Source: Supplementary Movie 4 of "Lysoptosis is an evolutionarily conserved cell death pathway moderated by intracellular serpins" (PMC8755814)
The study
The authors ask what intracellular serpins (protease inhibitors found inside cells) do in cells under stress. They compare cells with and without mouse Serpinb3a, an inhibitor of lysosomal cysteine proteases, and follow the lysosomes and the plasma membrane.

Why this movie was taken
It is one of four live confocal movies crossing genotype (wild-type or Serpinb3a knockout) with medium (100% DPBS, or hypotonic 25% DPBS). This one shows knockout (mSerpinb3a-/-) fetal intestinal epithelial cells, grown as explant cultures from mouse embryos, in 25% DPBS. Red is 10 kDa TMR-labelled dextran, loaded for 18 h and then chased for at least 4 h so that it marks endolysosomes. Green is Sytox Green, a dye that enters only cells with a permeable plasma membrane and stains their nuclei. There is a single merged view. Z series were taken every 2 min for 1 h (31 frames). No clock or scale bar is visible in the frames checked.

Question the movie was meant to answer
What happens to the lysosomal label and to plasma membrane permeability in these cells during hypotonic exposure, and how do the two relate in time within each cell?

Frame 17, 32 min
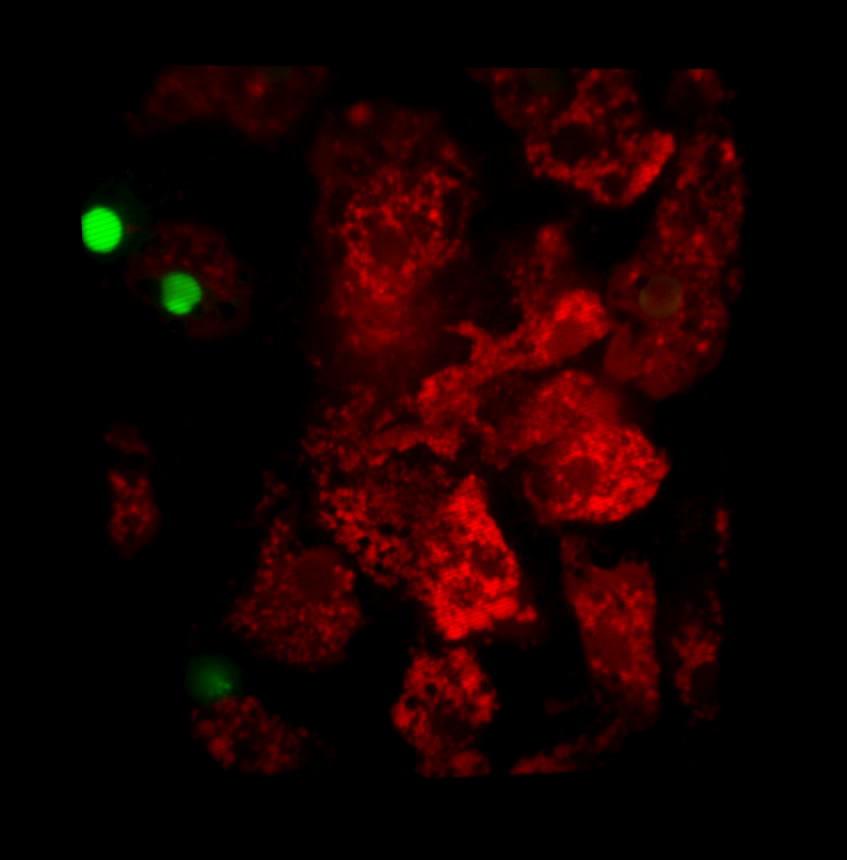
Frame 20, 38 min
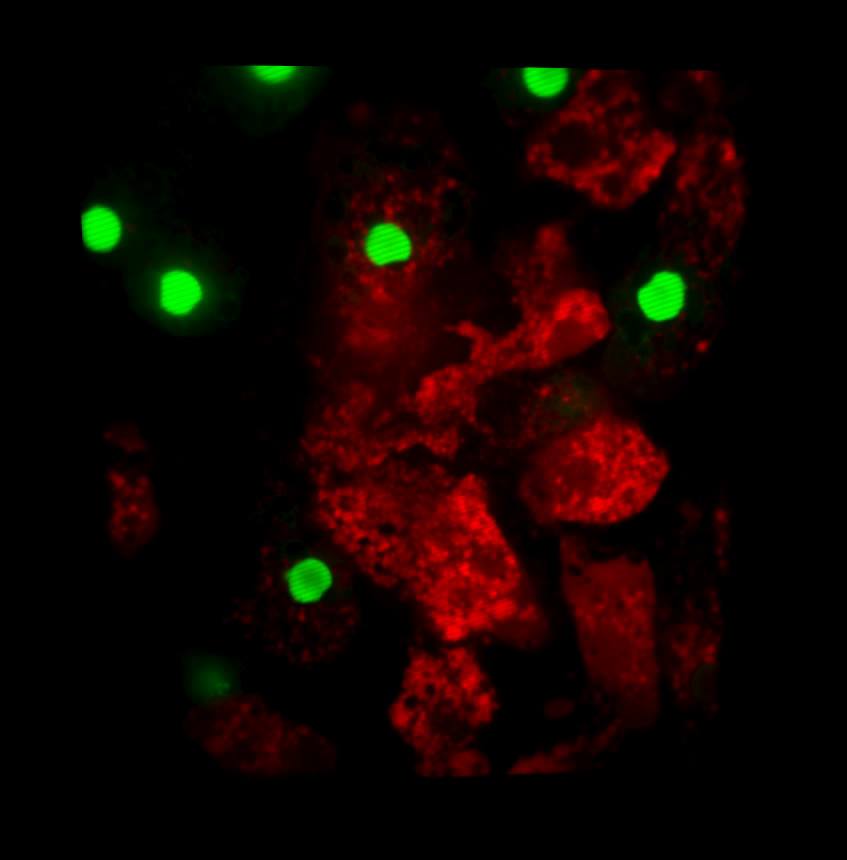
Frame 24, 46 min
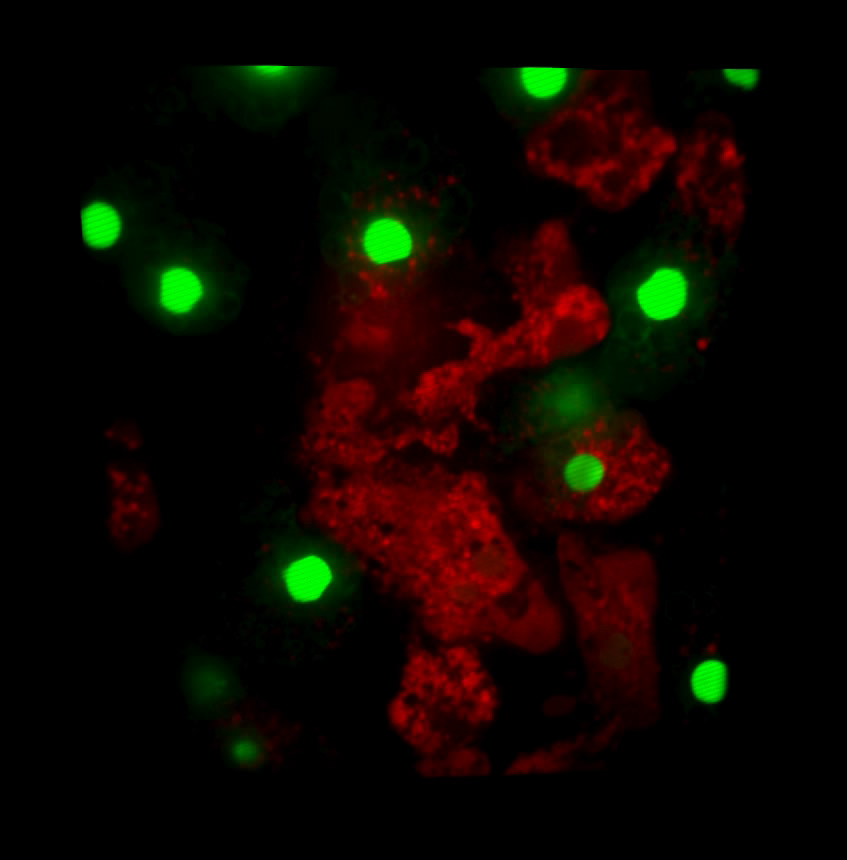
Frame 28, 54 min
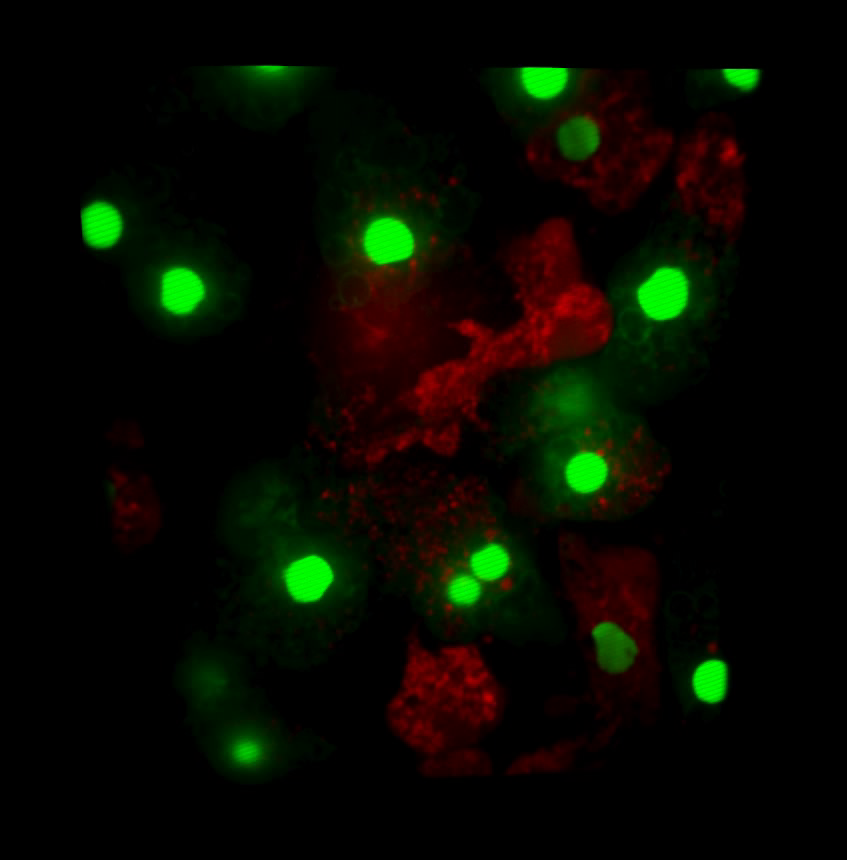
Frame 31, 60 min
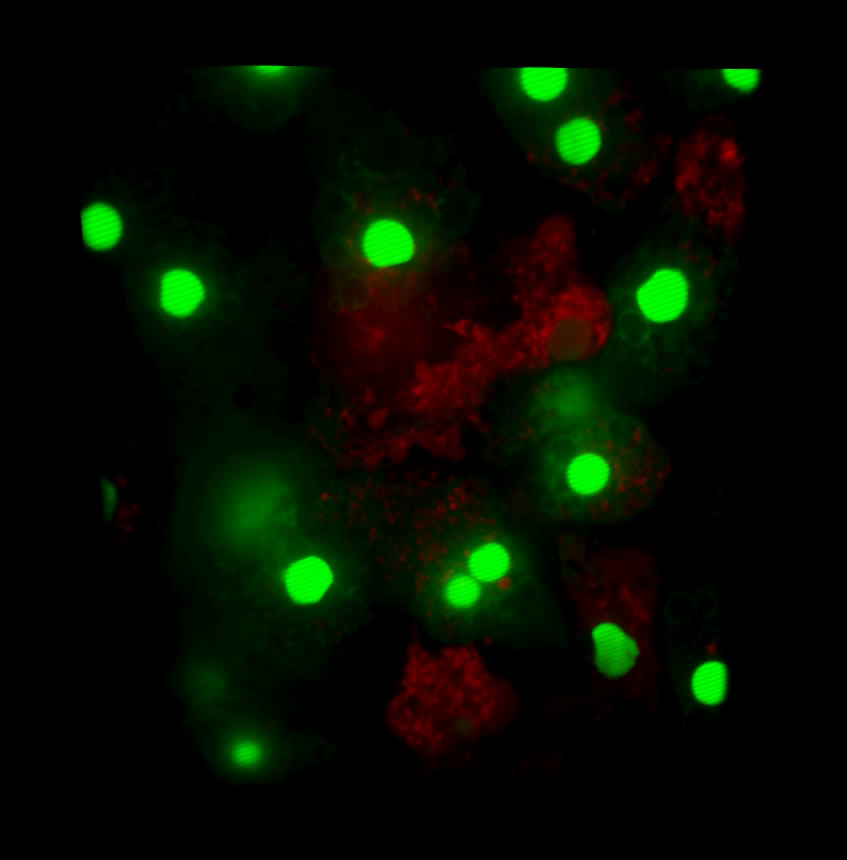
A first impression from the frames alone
Slow, apparently size-selective or limited plasma membrane breach. The frames show nearly uniform dextran from about 38 min, trace Sytox at 46 min, a slow Sytox rise, and diffuse dextran still present at 60 min. Neighbours empty within a few minutes of staining. Inference: its lesions may be few, small or repeatedly repaired, so death in this field may follow more than one type of membrane failure. Slow exchange from a thick or tightly attached cell is an alternative.

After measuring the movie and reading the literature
One dying cell leaks unusually slowly both ways
In one of 14 measured knockout cells dying in dilute medium, a dye seeps in and a released sugar tracer seeps out each about two and a half times more slowly than is typical for its neighbours, which suggests a less leaky or less exposed membrane but does not show a pore that selects by size.

A cell whose plasma membrane fails should take up Sytox and lose any free dextran. In this knockout field most cells do both within minutes; the tall cell at lower right, 1 of 14 measured, does both slowly. Its lysosomal dextran is almost uniform by 34-38 min and Sytox first shows at 44 min. Sytox then climbs at 10.4 grey levels per minute, against a median of 24.2 in the other 13 cells, and perinuclear dextran halves in 11.5 min, against 4.6. It ranks slowest in 7 of 9 dextran settings. Added black-level offsets do not remove the contrast with a cell failing at the same minute. That much is seen.

The causes proposed are untested: a movie cannot count lesions, block repair or try other dextran sizes. 'Limited' fits what is seen. 'Size-selective' is not supported: dextran loss relative to Sytox entry is 0.75 to 1.47 of the other cells' median wherever defined, 20 of 24 settings. But other cells differ 2.6- to 3.9-fold in this ratio, so a modest selection could hide, and in 4 settings the cell never lost half its dextran. No pauses suggest resealing; dextran loss speeds up.

My best reading, at about 50%, is a smaller total leak. Sytox enters more slowly the later a cell fails (Spearman -0.88, n=14), and for Sytox this cell ends that range. Dye depletion may feed the trend, since Sytox kinetics depend on concentration, but cannot slow dextran exit.

Several measurements go against me. Across all 14 cells the two rates are not correlated (rho -0.15, p 0.60), and dextran half-time is not significantly tied to failure time. By dextran alone the cell is an outlier, not the end of a range. Larger projected area goes with slower dextran loss (rho 0.69, p 0.007), so geometry matters. Five cells of similar area still halve in 4.6-5.4 min, so area does not explain this one, but height, attachment and cover are unseen; I give them 25%. The nucleus has two lobes staining one to two frames apart, the later one at an ordinary rate.

None of three measurable wild-type cells is slow in both, and the 100% DPBS movies have no deaths. The paper shows this field, rotated, in Fig. 1h-k without remark; Figs. 2 and 3 give endpoints only. Graded dye entry linked to dextran loss is known from secondary necrosis. What is left is one slow cell, followed in both channels.

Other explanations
1. Slow exchange from shape, tight attachment or cover (about 25%). It would slow both probes. Projected cell area does correlate with dextran half-time (rho 0.69, p 0.007, n=14; 0.63, p 0.039, n=11 without edge cells), which favours a geometric effect in the field, though not for Sytox (0.19, p 0.51). Area alone does not explain this cell: five cells of similar area (15,500-19,100 px against its 16,700) have half-times of 4.6-5.4 min. Height and basal sealing are unseen.
2. Size-selective pore (about 12%). Not supported, not excluded: ratios in the other cells span 2.6-3.9-fold, so selection below about threefold would be missed. Two probes, uncalibrated and clipped.
3. Two overlapping nuclei or cells (about 5%). Lobes stain one to two frames apart; the main lobe alone is still slow.
4. Repeated resealing (about 5%). No pauses at 2-min sampling; loss speeds up. Faster repair cycles would be invisible.
5. Sytox depletion by earlier dead nuclei (about 3% as sole cause; may feed the field trend). It cannot slow dextran exit, and x475 y574, failing at the same minute, stains at 21.9 grey/min.
6. Bound or vesicular dextran: minor; a few strands persist, but the apex is smooth.

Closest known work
PMC8720079 (passages opened), nearest: in L929 cells in secondary necrosis, dextran loss accompanies Sytox Blue staining, intermediate-staining cells are part dextran-positive, part negative, and slower-dying cells release more dextran early; GSDME loss slows staining. Same: graded permeabilization, dextran efflux tied to dye entry. Differs: flow-cytometry snapshots, photoporated dextran, death-receptor trigger.
PMC8167089 (passages opened): single-cell timing of membrane failure in ferroptosis, nanopores, ESCRT-III delaying death. Differs: trigger, no efflux/entry comparison.
PMC5574961 (passages opened): Sytox Green kinetics depend on dye concentration, nuclear accumulation and cell line, a caution here.
PMC10987646, PMC9754625 (NINJ1): not opened, abstracts only.
Left as new: both traces followed in the same cell during hypotonic death of Serpinb3a-null cells, with 1 of 14 slow in both.

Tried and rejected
Nuclear red as free dextran: rejected. My earlier statement that larger cells empty faster was wrong: larger projected area goes with slower dextran loss; areas are crude, from a watershed with straight borders and truncated edge cells. Nuclear area against Sytox rate: no relation (rho 0.27, p 0.34). Bleaching: mean red rises in movies 1 and 2. Focus: frame 12 is smeared but precedes the event, and the tall nucleus has a sharp edge. Unresolved: red falls before visible Sytox (integrated 890,000 at frame 16 to 645,000 at frame 23), and x590 y320, not yet stained, dims from 134 to 83 (frames 17-30); early leak, loss from the z range and dye-environment effects cannot be separated. Size selectivity retested over 24 settings: no consistent shift.

